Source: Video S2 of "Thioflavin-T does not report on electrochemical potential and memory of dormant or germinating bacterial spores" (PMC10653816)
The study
The authors follow individual bacterial spores exposed to germinants, imaging them together with the cationic dye thioflavin-T (ThT), to test what the dye's signal on spores reports. ThT has been used as a membrane potential dye in cells and also as a probe that binds beta sheets in proteins.

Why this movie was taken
It shows many heat-activated Bacillus subtilis PS4150 (Coatless) spores, which lack the protein coat and outer membrane, stuck to a poly-L-lysine coverslip. L-valine (10 mM, acts through germinant receptors) and 10 µM ThT in Hepes buffer were added at time 0, at 37°C. Left: phase contrast; dormant spores are bright, and a large drop in brightness marks loss of calcium-dipicolinic acid (CaDPA) from the core and its replacement by water. Right: the matching ThT fluorescence (470 nm excitation), shown in green. One frame per 15 s for about 60 min. No clock or scale bar is visible in the frames provided.

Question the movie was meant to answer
How does ThT fluorescence of individual coatless spores change over time, and how does it relate to changes in their phase-contrast brightness?

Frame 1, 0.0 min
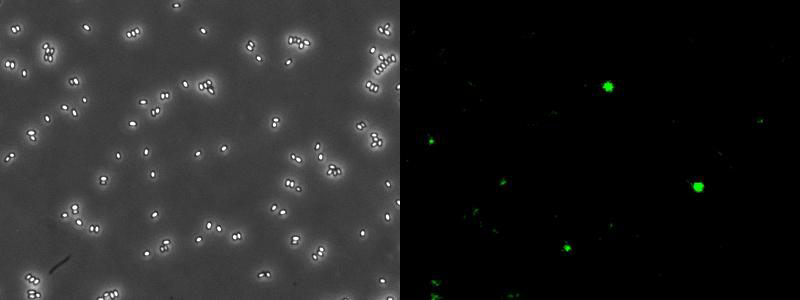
Each *B. subtilis* spore holds a dehydrated core packed with CaDPA, enclosed by an inner membrane, a germ cell wall and a peptidoglycan cortex. PS4150 spores lack the coat and outer membrane, so ThT should reach these inner layers easily. In wild-type spores, L-valine is sensed by the GerA receptor in the inner membrane. Monovalent cations are then released, the SpoVA channel lets CaDPA out, and cortex lysis allows the core to swell with water. The experiment asks when ThT signal changes relative to that CaDPA loss. A change could reflect membrane potential, but also dye binding to newly exposed sites, since ThT is cationic and fluoresces on some proteins.

At time zero nearly all spores, single or in small clusters, are phase-bright, so their cores still hold CaDPA and little water. Most carry almost no ThT signal at this display setting, so intact dormant spores bind little dye at first, or the dye has only begun to reach them. A few sites, mostly within clusters, are already weakly labelled, and two are intensely so. These two lie beside spores that look duller in phase, probably damaged or already germinated ones, although the cluster halos make that assignment uncertain.

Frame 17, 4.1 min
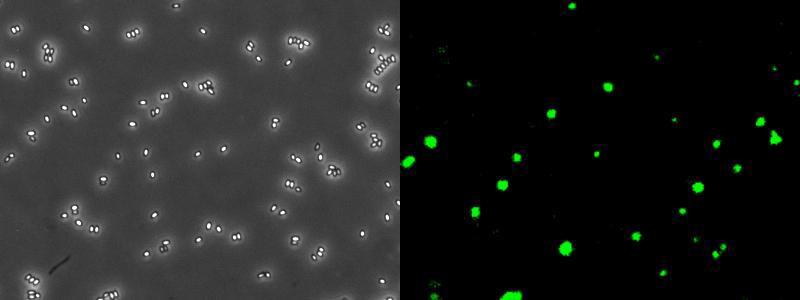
A growing subset of spores is taking up or binding ThT, probably as an early step of germination, while most spores still hold their CaDPA. Labelled sites rise from a handful to about two dozen, each starting at its own time and climbing over a minute or more; several of the faint sites at time zero were among the first to strengthen. Unlabelled neighbours share the same dye, so slow dye arrival alone cannot explain the pattern. Spores differ in when they respond, perhaps through differing germinant receptor levels.

The order is clear in one spore near the right-hand clusters: its ThT signal appears by about 2 min and strengthens while the core remains phase-bright, and the core turns dark only between 3.3 and 4.1 min. Many other labelled spores are still bright. ThT rise can therefore precede major CaDPA loss, fitting either early ion movements that make the membrane potential more negative or newly available binding sites; this movie cannot separate them. The spreading spots reflect display saturation, not spore swelling.

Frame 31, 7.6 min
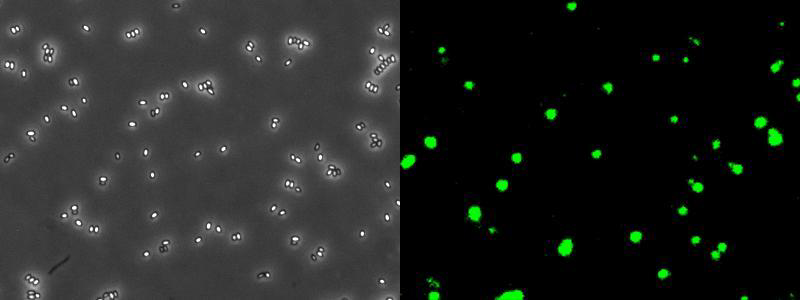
More spores are entering the ThT-rising phase one at a time, and the first wave of CaDPA loss has begun. Labelled sites rise from about two dozen to between 35 and 40, while at least 15 of roughly 115 resolvable spores lose core brightness. In the right-hand clusters, a second spore often begins to label beside one labelled minutes earlier. Because such neighbours share the same L-valine and dye, the delay probably lies within each spore, in receptor number or signal threshold.

An isolated spore left of centre shows the order without confusion from neighbours: its ThT appears at about 2 min and is nearly at its maximum when the core fades quickly between about 4.6 and 6 min. A fade of one to two minutes fits CaDPA release, which takes about 2 min per spore in other work [PMC11841064]. A second isolated spore near the centre goes from faint to strong ThT signal while its core is still bright, only starting to dim.

The spore that darkened by about 4.5 min keeps its ThT but gains little more. Its signal therefore seems to level off around CaDPA release, either because potential stabilises or because binding sites fill; saturation limits that comparison elsewhere.

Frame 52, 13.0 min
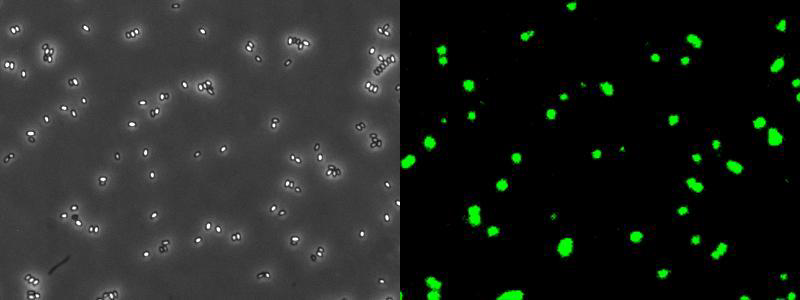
Spores keep entering the ThT-rising phase asynchronously, while many of those labelled earlier now release CaDPA. Labelled sites reach nearly 50, and at least 15 more cores fade in this interval. Two isolated spores, one left of centre and one near the middle, first show clear signal at about 11 and 12 min while phase-bright. The rise often takes four to six minutes from faint to strong. A gradual rise suggests dye accumulating or binding sites opening progressively, but does not tell which.

The isolated central spore that labelled while phase-bright loses its core brightness between about 7.4 and 9.2 min, just after its ThT reaches its maximum. Several spores to its right and in the upper right do the same at between 8 and 12 min. ThT then persists without further gain, so the rise typically ends as CaDPA is released. These cores stop at grey, as expected of partly hydrated cores.

In the lower-left cluster, an already dull spore turns darker and shifts abruptly between about 10 and 11 min, lengthening the ThT patch. It is probably hydrating further after its CaDPA loss, so it says little about the order.

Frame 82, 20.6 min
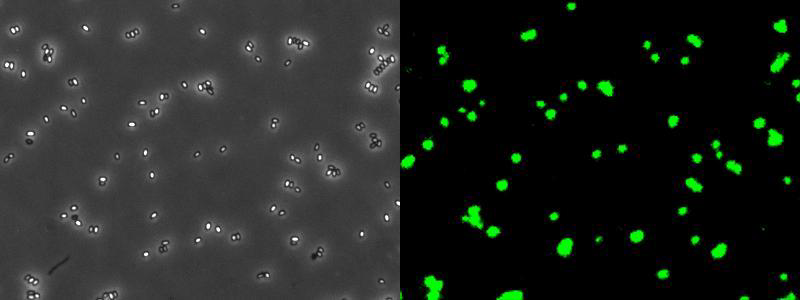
Spores keep starting to germinate asynchronously, with ThT-labelled sites now just over 50 and the newcomers often small and slow to strengthen. At least 15 more labelled spores lose core brightness. The isolated spore right of centre shows the usual order again: its ThT goes from a speck at 13 min to near its maximum by about 15 min, and its core then fades between 15.3 and 16.8 min, consistent with CaDPA release. A spore near the right edge has a shorter lead: its ThT appears at about 14.5 min and is still rising as the core fades between 16 and 17.5 min. The delay between the two events therefore varies.

Two already dull, labelled spores, in the left-hand pair and a lower-right cluster, turn truly dark and shift position by about 15.5 min. This fits two steps: CaDPA loss leaves a phase-grey, partly hydrated core, then cortex breakdown lets it swell and turn dark [PMC11841064]. Coatless spores probably depend on SleB for this, because CwlJ sits in the coat.

ThT persists through darkening, but the left-hand pair's patch shrinks slightly, so the plateau I described may not hold in every spore. Full hydration evidently does not bring a large new ThT rise there.

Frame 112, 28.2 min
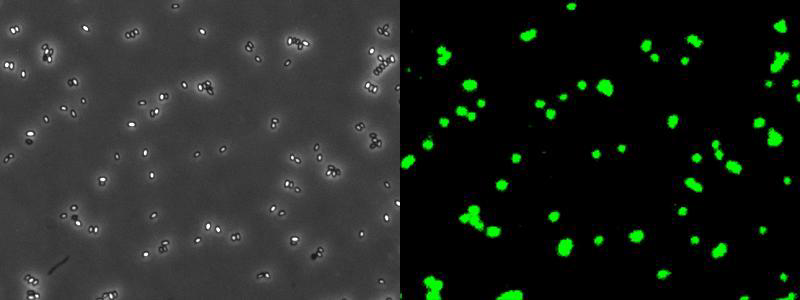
Few new spores are responding now; most of the change comes from already labelled spores losing their CaDPA, about 15 of them in this interval. Only about three ThT sites appear or emerge from a speck, two at still phase-bright spores toward the right edge. Faint sites in the upper-left group and the lower-left cluster strengthen over several minutes.

The isolated spore left of centre at lower level repeats the sequence with a long delay: its ThT approaches its maximum by about 19 min, and the core fades only between about 27 and 28.5 min. A spore at the left of the lower-left cluster fades sooner, at about 24 to 25 min, as its ThT nears its maximum. The time from ThT rise to CaDPA release therefore differs widely between spores.

By contrast, many phase-bright spores remain unlabelled after 28 min in the same dye and L-valine, including one touching a dark, labelled spore. They are probably superdormant, perhaps with few receptors, and their low signal ties ThT to germination rather than exposure time.

The left-hand dark spore's ThT patch shrinks by about a tenth, but most labelled spores change by only a few per cent, so the plateau after release generally holds.

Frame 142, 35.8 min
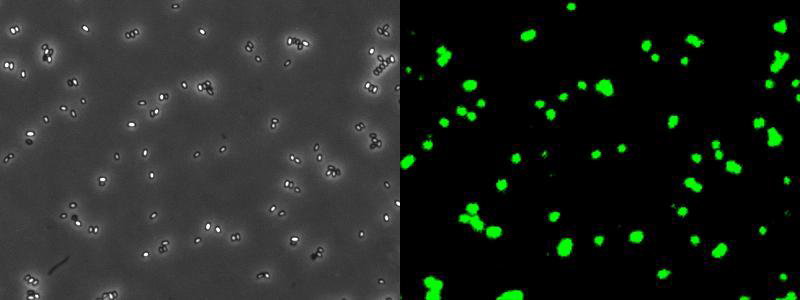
Germination has slowed but not stopped: about five labelled spores lose their CaDPA in this interval, against about 15 in the one before. An isolated spore right of the lower middle, strongly labelled by about 25 min, fades between 30 and 32 min, and the upper spore of the lower-left cluster fades and shifts at about 31.5 min. In a row of three at the upper right edge, ThT strengthens while the middle spore dulls and its two neighbours stay bright.

Several spores I called unlabelled now show faint ThT. Of two isolated phase-bright spores near the middle, the upper one climbs to about half of a strong signal by 35.8 min, probably a late start of germination, while the lower one shows only a weak speck. Similar specks lie at bright spores near the left and right edges. The weakest could be slow germination responses or gradual dye binding to dormant spores. Exposure time alone still explains little, because many other bright spores show almost none.

Meanwhile, ThT keeps slowly weakening in the dark spore touching a bright partner, whose patch shrinks further, while most other labelled spores hold steady. This fits dye loss or falling potential in that spore; general photobleaching should affect the others too.

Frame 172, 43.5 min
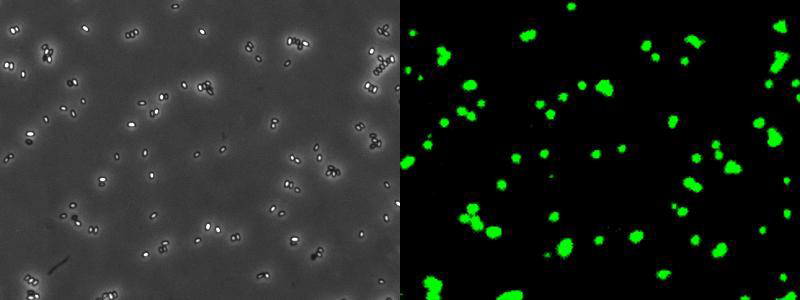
Late spores are now going through the whole sequence, ThT rise and then CaDPA loss. Of the two isolated spores near the middle, the upper one reaches nearly its full ThT signal by about 39 min, and its core then fades between about 40 and 42 min. A bright spore near the right edge goes from broken specks to solid ThT from about 37.5 to 40.5 min and fades at 40 to 41.5 min. Three long-labelled sites, in the lower left and in a right-hand cluster, also contain a spore that dulls at between 38 and 42 min. Late responders therefore behave like early ones, with release coming as the ThT rise ends.

The lower middle spore strengthens slowly from a speck while still phase-bright. Weaker ThT gains also appear in a pair at the upper left and in a right-hand pair.

Two isolated spores in the upper right, grey since about 12 min, gradually darken without much change in ThT. This suggests that cortex breakdown can follow CaDPA release by more than 20 min, perhaps because only SleB is active. The dark spore below a bright one at mid-left also darkens further, and its ThT falls by about a fifth, while most other germinated spores hold steady.

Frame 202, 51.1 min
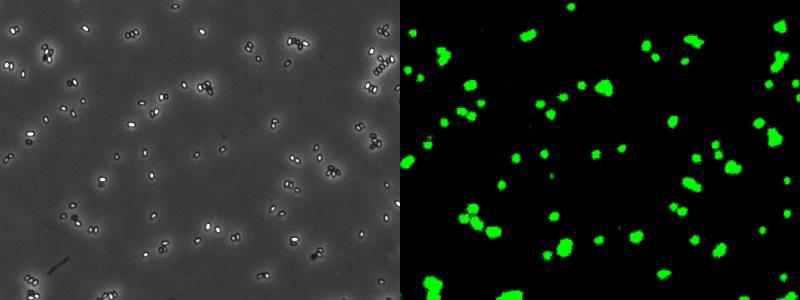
A handful of late spores are still moving through germination, some raising ThT and others losing CaDPA. A spore beside the large lower-middle cluster goes from weak to nearly full ThT signal, and the brighter member of a right-of-centre pair strengthens over the whole interval next to a duller, earlier-labelled partner. Both are only starting to dim by 51.1 min, so most of the ThT gain again comes before major CaDPA loss. A spore near the left edge also gains signal.

At least three labelled sites contain a spore that clearly fades at between about 45 and 48 min: the upper-left pair, where one spore dulls as its ThT rises; the lower-left corner cluster; and a small right-of-centre group. CaDPA release is therefore rare now but has not ended.

The lower of the two isolated middle spores roughly doubles its ThT while staying phase-bright. This is a slow, sustained rise, much slower than in early responders. Several other bright spores, including a close pair nearby, show almost no ThT after 51 min, which again argues against exposure time alone driving the signal. Most germinated spores keep their ThT.

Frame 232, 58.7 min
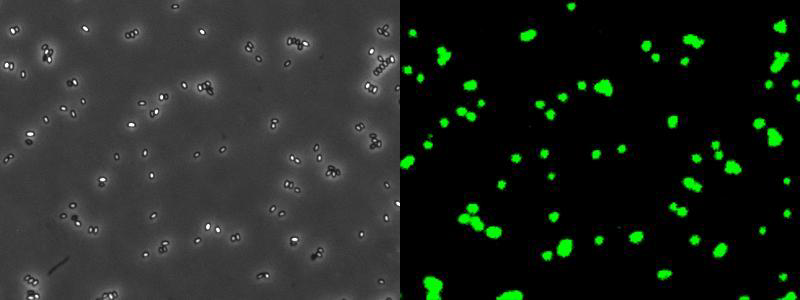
The last late responders are now losing their CaDPA. The spore beside the large lower-middle cluster fades between about 52 and 53.5 min, and the brighter member of the right-of-centre pair between about 51.5 and 54.5 min, both with ThT already at its maximum. A spore in the upper-right cluster, at a site strongly labelled since about 13 min, fades at 52 to 54 min, although ThT from its neighbours hides when its own signal rose. A spore near the left edge dulls more gradually, by about 56 min.

The lower of the two isolated middle spores becomes strongly labelled by 58.7 min, with its core still mostly bright and perhaps just starting to dim. Its rise has taken over 20 min, so it looks like very slow germination, not passive binding at a dormant spore. A faint speck also comes and goes beside the bright spore touching a dark one on the left, too weakly to count as a response.

Most ThT patches hold steady; only the dark spores in the left-hand and mid-left pairs lose a little more.

The close bright pair stays essentially unlabelled after nearly an hour, so dormancy with low ThT can persist despite L-valine and dye.

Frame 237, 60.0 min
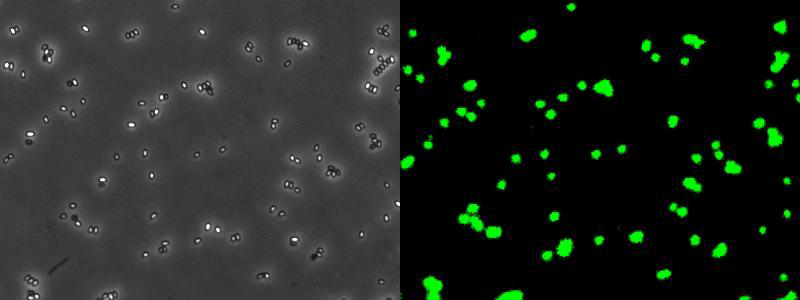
The population is essentially static over this last minute or so: no spore clearly loses its CaDPA and none begins a definite ThT rise. The lower of the two isolated middle spores is now strongly labelled with a mostly bright core that is only slightly dimmer than before. The speck beside the bright spore touching a dark partner on the left still only flickers.

After an hour, the spores are in three broad states. Roughly a fifth, including the close bright pair and isolated spores near the top, remain phase-bright, most with almost no ThT, probably superdormant. Most are labelled and phase-grey, having lost CaDPA, including nearly all late responders. A smaller group has gone on to turn dark, and these mostly keep their ThT.

A strong ThT signal therefore marks a spore that is about to release its CaDPA or has done so: the rise comes first and usually levels off as the core fades. Early ion movements or newly exposed binding sites could both explain this; the movie alone cannot decide.

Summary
L-valine drives these coatless spores into germination one at a time. In wild-type spores the GerA receptor senses it, ions leave, SpoVA channels release CaDPA, and cortex breakdown lets the core hydrate. At 0 min nearly all spores are phase-bright with little ThT. Labelled sites, some covering several spores, reach about two dozen by 4.1 min, nearly 50 by 13.0 min, just over 50 by 20.6 min and about 60 by 43.5 min. Individual spores usually take about two to nine minutes to become strongly labelled, a few late ones longer. Each then loses core brightness in about two minutes, consistent with CaDPA release. Most of these losses fall between about 4 and 28 min, at 15 or more per interval described, with a thin tail of late ones until about 56 min. Some grey cores later turn fully dark. By 60.0 min roughly a fifth of the spores remain bright, most nearly unlabelled and probably superdormant; the rest are grey or dark and mostly keep their ThT. Neighbours share dye and germinant, so the differing start times probably arise within each spore.

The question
The movie answers this well for isolated spores. ThT rises from almost nothing while the core is still phase-bright, and the fast brightness drop follows, ending a median of about six minutes after ThT reaches half its maximum. In most spores ThT is near its maximum when the drop begins; in a few it is still rising through the drop. One spore right of centre goes from a speck at 13.0 min to near-full ThT at 15 min and fades by 16.8 min; the upper middle spore labels from about 32 to 39 min and fades by about 42 min. Of about 30 labelled spores clear enough to follow, only the lower middle one, labelled last, has not clearly faded by 60.0 min. Some slow dimming accompanies the ThT rise, so ThT precedes rapid CaDPA loss but perhaps not slow early leakage. After the drop ThT mostly stays flat, with no second large rise. Display saturation and clusters limit intensity comparisons. The movie cannot tell membrane potential from dye binding to exposed sites.

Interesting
1. ThT stops rising at about the time CaDPA leaves, in early and late responders alike. The rise may report a committed state before release, or binding sites that open until release. I am confident of the order, not its cause. Removing L-valine after the rise, and comparing receptor-null and *spoVA* coatless spores, would test this.

2. Most spores stay grey after CaDPA loss and only about a fifth turn dark, some more than 20 min later. In other work cortex breakdown takes about 6–15 min and CwlJ sits in the coat [PMC11841064], so coatless spores may rely on slower SleB. Confidence is moderate, since focus and halos affect phase brightness. Measuring single-spore CaDPA by Raman and comparing coatless *sleB* mutants would help.

3. The study's wild-type movie shows dormant spores already carrying visible ThT at time 0, whereas dormant coatless spores carry almost none. This suggests that the coat or outer membrane holds some dye before germination, but the two displays may be scaled differently. The rise in coatless spores must come mainly from inner layers or coat remnants. Unsaturated imaging of both strains at one setting, with potassium or ionophore clamping and ThT added only after germination, would help separate these. A ThT decline is clear in only two dark spores, so general photobleaching is unlikely to be large.

